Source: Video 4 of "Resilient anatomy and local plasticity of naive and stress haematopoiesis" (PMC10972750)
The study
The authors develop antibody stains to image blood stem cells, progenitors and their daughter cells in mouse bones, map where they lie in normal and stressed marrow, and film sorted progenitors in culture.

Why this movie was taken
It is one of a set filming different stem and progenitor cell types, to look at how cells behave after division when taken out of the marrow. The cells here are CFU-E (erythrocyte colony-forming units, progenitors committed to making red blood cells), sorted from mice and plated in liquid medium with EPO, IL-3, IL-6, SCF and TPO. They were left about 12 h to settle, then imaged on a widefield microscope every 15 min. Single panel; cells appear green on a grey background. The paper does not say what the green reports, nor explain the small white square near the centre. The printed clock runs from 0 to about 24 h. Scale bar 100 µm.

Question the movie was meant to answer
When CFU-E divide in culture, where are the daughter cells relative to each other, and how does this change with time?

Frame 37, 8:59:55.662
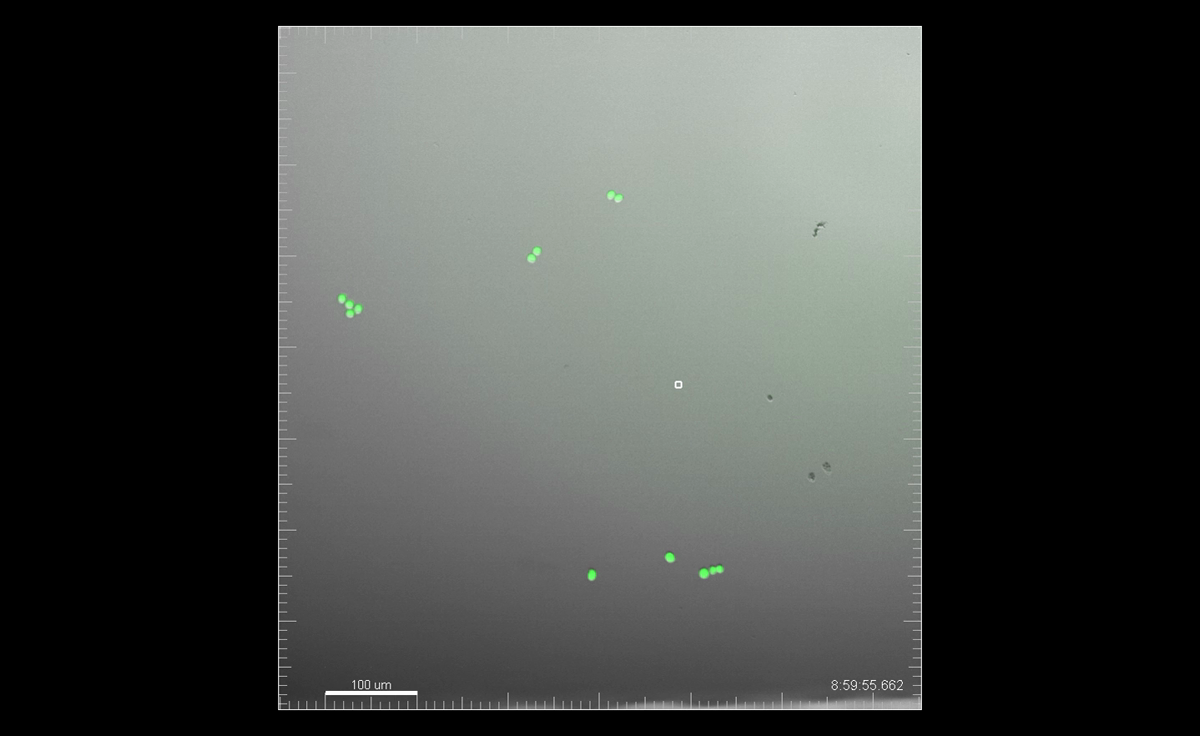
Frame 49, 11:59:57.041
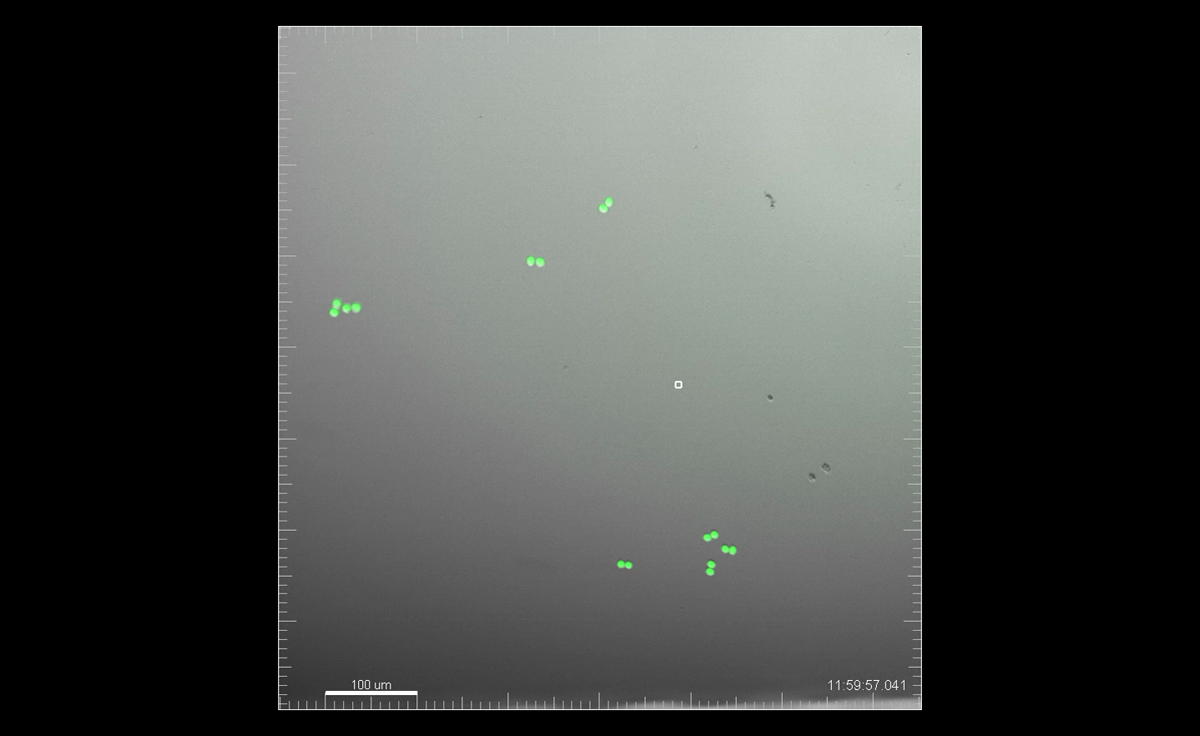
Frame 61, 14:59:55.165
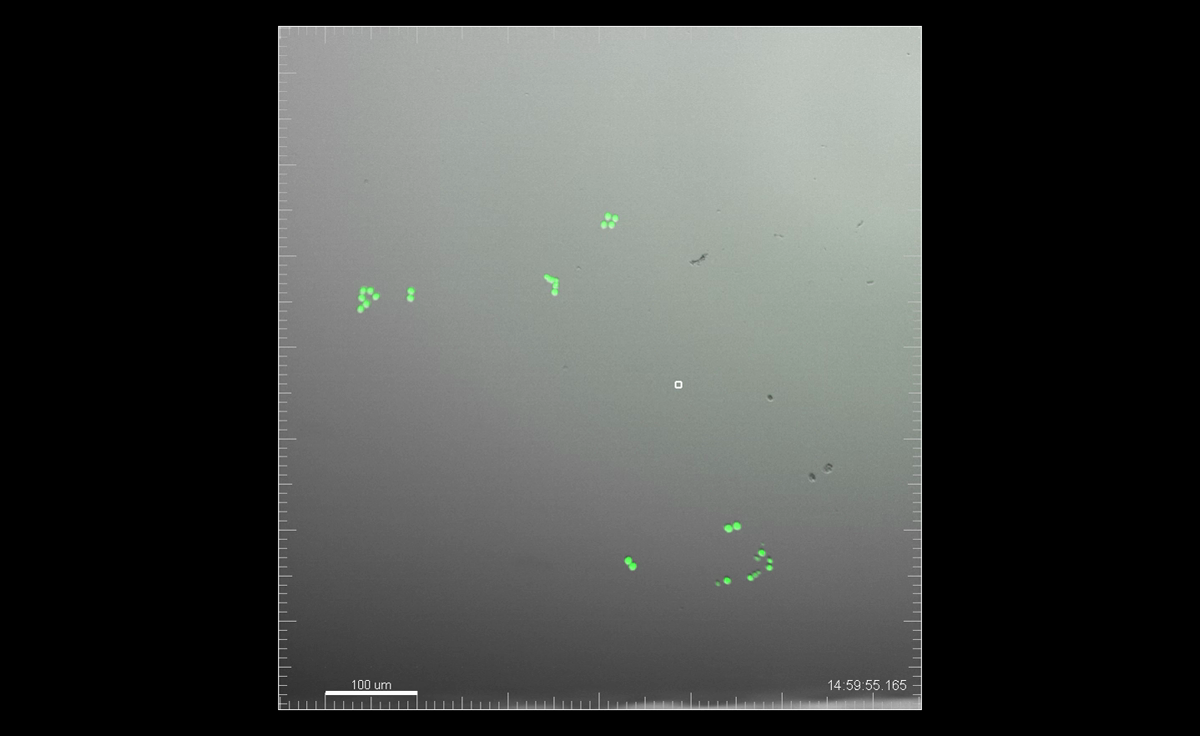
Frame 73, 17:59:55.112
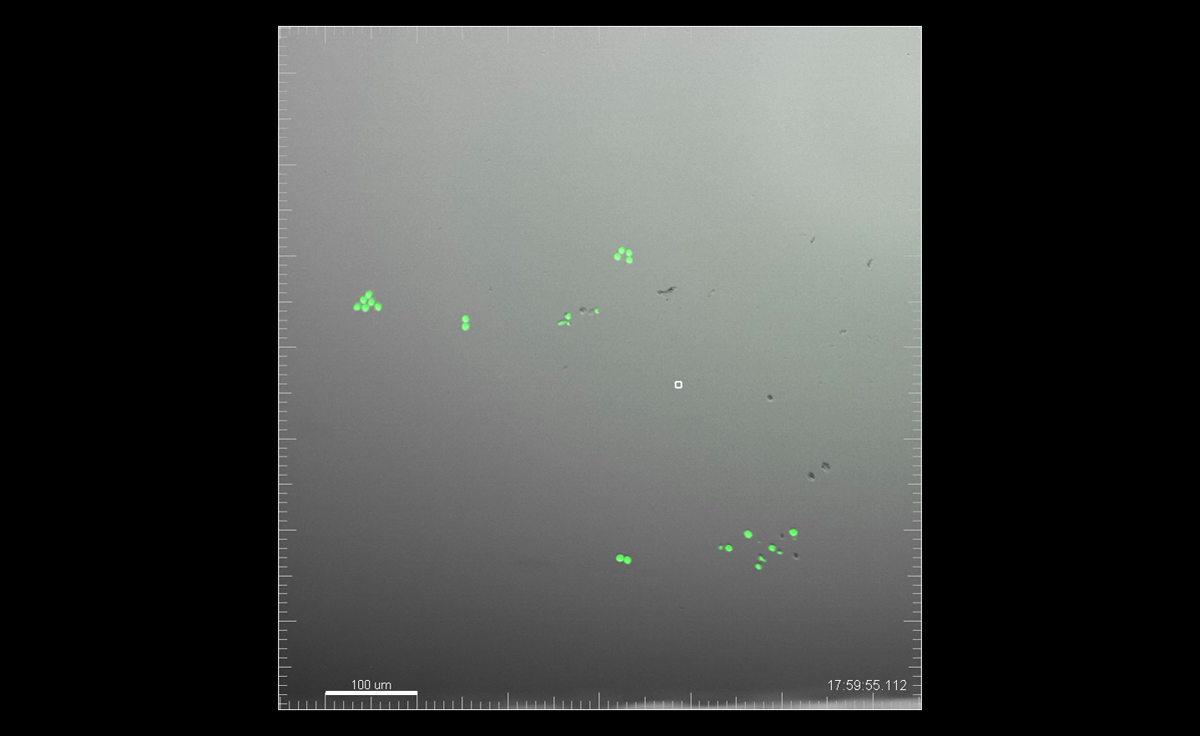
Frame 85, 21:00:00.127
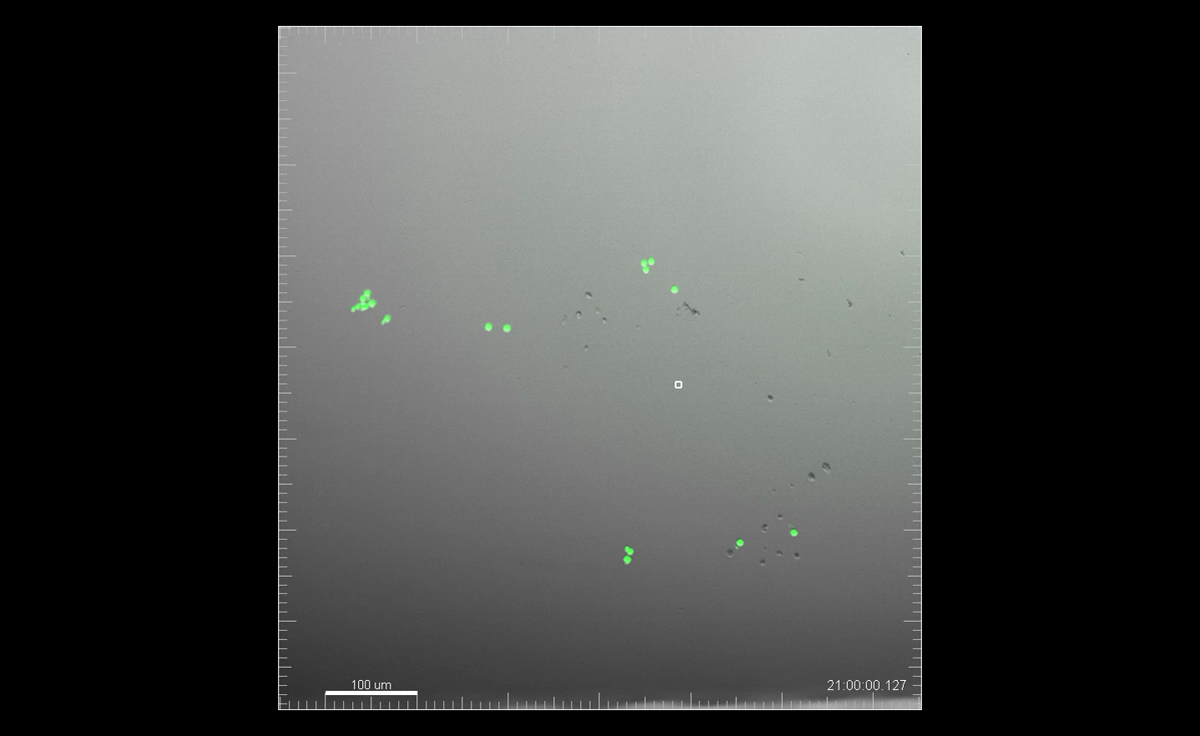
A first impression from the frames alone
Four close relatives break up within about 45 minutes while neighbouring cousins survive. Seen: one doublet breaks into unequal labelled bodies at 13:00-13:15 and the other by 13:45. All four cells descend from the same earlier doublet, while cousins about 35 µm away stay rounded for many hours. The upper doublet (2 of 2 cells) and the tapered pair (2 of 2) also share their fate. Inference: survival or death may be set in an ancestor, for example by inherited levels of EPO-receptor signalling or anti-apoptotic proteins. The earlier doublet may not be a sister pair, because its members shuffled after birth, and the relatives share a location and light exposure.

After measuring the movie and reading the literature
Paired red-cell progenitors break apart nearly together
In one film of cultured red-cell progenitors, four related cells (two touching pairs) broke apart within 45 minutes while two equally close cousins lived on, which fits the known tendency of sister cells to share their fate but does not show that an ancestor set it.

The event is real: 4 of 4 cells of one branch break up within 45 minutes. In the lowest CFU-E family the left of two doublets opens to 67 um while the right one never opens. All four cells divide at frames 37-40, giving four pairs. Both right-hand pairs then break into unequal green bodies, one at 53-54 and the other between 55 and 56. Peak counts rise from two to three or four there and stay at two in the cousin pairs. The bodies later lose green and leave grey remnants. This looks like apoptosis, but no death marker was used.

The branch assignment holds: exchange with the nearest cousins, which touched the quartet around frame 42, is always the costlier link. Those two cousins lay 37-43 um away, as far as the doomed pairs were from each other, and stayed round for hours. Position alone does not explain who died.

The inference that an ancestor set the outcome is not shown. With pairs as units, two dying pairs of four share a branch one time in three by chance. The earlier doublet may not be sisters; my tentative best track even mixed the two founders, within its error. The sister branch does not behave as a unit.

Agreement within pairs is better supported, but only for timing. Of five doublets with a breakup, three broke within one frame, one an hour apart, and one disagreed. Shuffling onset times inside the bottom family gives P = 0.028. Agreement in death versus survival is 7 of 7 before frame 79 (P = 0.012) but 6 of 7 to the end (P = 0.10), and not significant inside the bottom family. In the upper quartet the detached fourth cell outlasted its three touching relatives, which favours contact. Inheritance and contact stay confounded, and the mechanism is untested.

The paper's Fig. 3m,n and Supplementary Fig. 3 follow daughters only to 2 h, and I found no mention of death in these cultures. The four other films opened track one founder each and cannot test it.

The nearest known result is sibling agreement in primary B-cell pedigrees, with similar findings in B cells, leukaemia cells and colon cancer cells, where proximity was tested and rejected. Fas/FasL and light toxicity remain alternatives. I commit at about 60% to ordinary sister correlation in death timing, seen in one small CFU-E film. What is left as new is only the cell type.

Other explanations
1) Contact-borne death or shared immediate surroundings (Fas/FasL, a dying partner), about 22%. For: the dying pairs were touching; the right quartet stayed in contact to frame 44; the fourth cell of the upper quartet, which had detached, stayed round. Against: the two pairs had been apart over 1.5 h and were 38 um apart at breakup; L2 touched the quartet at 42 and survived; in contact, L1 cells still disagreed; Fas/FasL co-expression is largely splenic.
2) Shared age, cell-cycle clock or light damage, about 12%. For: the two mothers divided one frame apart; the upper pair broke when its cousins divided; light kills human MEPs in time-lapse. Against: L1 and L2 were born only 15-45 min later and lasted over 9 h; age at breakup differs (about 4 h v about 10 h).
3) Death set in an ancestor above the mother, for the whole branch: not separable from chance grouping of two sister pairs (1/3).
4) Enucleation or division, under 4%: several unequal bodies per cell, later loss of green.
5) Imaging artefact, under 2%: neighbours unchanged in the same frames, remnants visible in transmitted light.

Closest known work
Nearest: PMC2880079 (opened), primary B-lymphocyte pedigrees: siblings differ in divide/die fate in under 20% of cases; two heritable factors inferred. Same: kin correlation of death and division in primary blood cells. Differs: lymphocytes, 107 and 89 pedigrees.
PMC6299096 (opened): sister death times rho about 0.64, cousins about 0.38 under cisplatin; unrelated cells at like distances do not agree. Same proximity test as needed here; colon cancer cells with drug.
PMC6303304 (opened): sister times to death correlated, leukaemia cells, vincristine.
PMC6139340 (opened): B-cell siblings concordant for death v division.
PMC9519589 (opened): human MEP/erythroid lineage trees; death in erythroid daughters under 5%; light toxicity; no kin correlation of death in passages read.
PMC3132744 (opened): Fas/FasL death in early erythroblasts, the contact rival.
Left as new: only the cell type, mouse CFU-E progeny, as one anecdotal family.

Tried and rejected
My first version used only the 7-of-7 score (P = 0.012); scoring to the end of the movie weakens it to 6 of 7 (P = 0.10), so the claim was narrowed to timing. Watershed tracking failed in touching clumps and was replaced by mixture fitting with clade-swap costs. The founder test started from guessed sister labels at frame 5; its best path put one descendant of each founder in each doublet, which goes against a sister-pair reading, but margins are too small (63 v 74, 113 v 142) to use. Left-family deaths were not scored by pair (cells stay clumped). Upper-quartet sister pairing is unknown; its onsets differ by 2-11 frames depending on pairing, looser than the tight pairs. GFP level is not informative (pair totals about 11.4-13.7k, saturated display).

